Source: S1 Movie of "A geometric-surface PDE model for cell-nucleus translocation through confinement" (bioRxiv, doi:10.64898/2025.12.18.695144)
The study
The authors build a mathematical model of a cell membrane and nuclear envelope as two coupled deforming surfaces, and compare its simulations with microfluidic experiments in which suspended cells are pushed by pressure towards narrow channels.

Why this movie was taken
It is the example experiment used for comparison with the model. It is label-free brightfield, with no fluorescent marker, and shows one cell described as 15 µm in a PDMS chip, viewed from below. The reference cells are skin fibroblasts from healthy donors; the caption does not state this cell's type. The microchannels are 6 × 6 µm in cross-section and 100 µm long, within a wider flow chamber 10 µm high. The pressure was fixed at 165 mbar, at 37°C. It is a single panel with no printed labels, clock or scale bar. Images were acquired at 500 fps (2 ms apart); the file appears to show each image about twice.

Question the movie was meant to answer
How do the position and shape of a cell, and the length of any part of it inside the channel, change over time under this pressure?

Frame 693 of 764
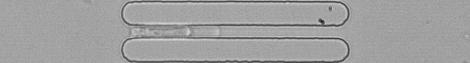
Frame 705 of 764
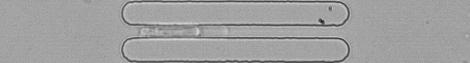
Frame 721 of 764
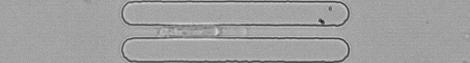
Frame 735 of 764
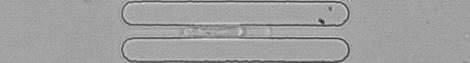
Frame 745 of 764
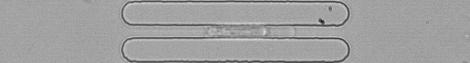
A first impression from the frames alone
Fully enclosed cell speeds up nearly twentyfold without visible change of shape. Frames: after the rear leaves the rounded mouth, the cell goes from about 170 µm/s to about 3 mm/s (if images are doubled). Length stays near 38–39 µm, the internal boundary keeps its shape and visible channel width is even. Established: inertia is negligible at this scale, so under constant pressure resistance must be falling, or the local pressure drop rising. Inference: a fluid film thickens, cell–PDMS contacts break, or cortex and contents relax and press less on the walls. A pure entry-deformation model with constant wall friction would predict near-steady sliding, so a history-dependent wall interaction may be missing from the description.

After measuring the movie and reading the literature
Trapped cell keeps accelerating along a straight channel
In the one cell filmed, a pressure-driven cell wholly inside a narrow straight channel did not slide steadily but sped up about 17-fold with almost no change of shape, its speed growing by a roughly constant factor for each 27 µm travelled; why is untested.

Untested first: there is one experimental cell (1 of 1), no pressure or height record and no view of the wall gap, so the cause cannot be settled here.

A suspended cell pushed into a 6-µm channel takes most of a 1.5-s movie to squeeze in, then crosses the rest in about a tenth of a second. The first reader noticed that the crossing is not steady. That is correct.

Tracking the cell's internal pattern gives a steady 90 µm/s while its rear leaves the curved mouth (frames 675-691). From about frame 693 speed rises smoothly to 1.2 mm/s over frames 749-757 and 1.58 mm/s in the last step. Absolute speeds in the first report are twice too high: the paper's time-stamped panels fix one file frame at 2 ms, and its 0.018-s panel differs from frame 11, so those images are not doubled. The ratio, about 17-fold, stands. The cell shortens by about 2% and its pattern moves rigidly; visible channel width varies by at most 2%.

Over frames 705-755 speed grows exponentially with distance, one e-fold per 26.7 µm, with 2.7% scatter against 12.9% for time. This is not decisive: in frames 705-735 time and distance fit equally well, a power law fits slightly better there, and near the onset the law is poor.

Inference: with inertia negligible and pressure nominally fixed, resistance per unit speed fell or local driving pressure rose. Falling wall resistance is likeliest. The e-fold is about the length of the dense rear-to-boundary segment, which would suit a contact renewed or shed as the cell slides, but that is one coincidence in one cell. Relaxation of the cell's pressure on the walls is a strong rival, helped by the slight shortening and a small, optically confounded fall in wall displacement. Rising flow and unseen height change remain possible.

The paper partly covers this. It states that the cell accelerates once fully inside and credits reduced geometric resistance. Its experimental curve plots tongue length, which becomes cell length after enclosure, so acceleration in the channel is invisible. Its model settles at 100 µm/s, more than ten times below the final measured speed; that mismatch is not discussed in the text I read.

Slow entry and fast transit are known, and transit speed has been modelled as drag minus wall friction. What is left as possibly new is the sustained acceleration itself and its distance dependence; the experiment's original paper, with over 400 cells, was not reachable and may contain it.

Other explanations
1. Stress relaxation: the squeezed cell presses less on the walls with time. For: about 2% shortening, slight fall in apparent wall displacement, time fits as well as distance in frames 705-735. Against: time fit worse over the full window, though relaxation need not give exponential speed. About 0.3.
2. Local pressure or flow rising (neighbouring channels clogging, regulator drift). For: neighbours outside the crop, pressure not recorded. Against: smooth, and onset coincides with the rear leaving the mouth. 0.15.
3. Channel height growing along its length. For: height unseen, slight widening seen. Against: width changes at most 2%. 0.1.
4. End of entry deformation alone. Explains the kink near frame 693 but not the 5-fold rise in frames 705-755, fully enclosed. 0.03.
5. Timing artefact: the paper's clock agrees and the rise is smooth. Below 0.03.

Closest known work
Nearest opened: PMC6255798 (passages read): HeLa cells in a 7-µm constriction; mean 4, 70 and 26 mm/s in entry, transit and exit. Same: slow entry, fast transit. Differs: constant flow rate, one mean transit velocity.
PMC8877651 (passages read): transit speed from viscous drag minus compressive wall friction. Same force balance; differs: one speed per cell and channel, no history-dependent friction in the passages read.
PMC10366299 (passages read): cells carried by flow without wall contact. PMC10786721 (passages read): entry of breast cancer cells; liquid-drop models assume a lubrication layer.
PMC4585905 (listing only): transportability set by stiffness and surface friction.
Left as possibly new: the measured sustained acceleration inside the straight channel and its distance dependence, in one cell. Not reached: Jebane et al. (ref 18, source of the experiment, over 400 cells), Byun 2013 PNAS, and work on lubrication of cells in constrictions; any of these may report it.

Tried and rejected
Image doubling: not supported by the paper's frame-10 panel. Illumination flicker as a clock: no usable beat. Tip-only tracking: faint, sometimes jumped about 28 px onto the wrong boundary; those frames excluded. Power law in distance: collapsed to an exponential (huge n) or failed to fit in most windows, but fitted slightly better than the exponential in 695-755 and 705-735, so not fully excluded. Wall-line displacement as a pressure gauge: confounded by optics. One search refused at the limit.

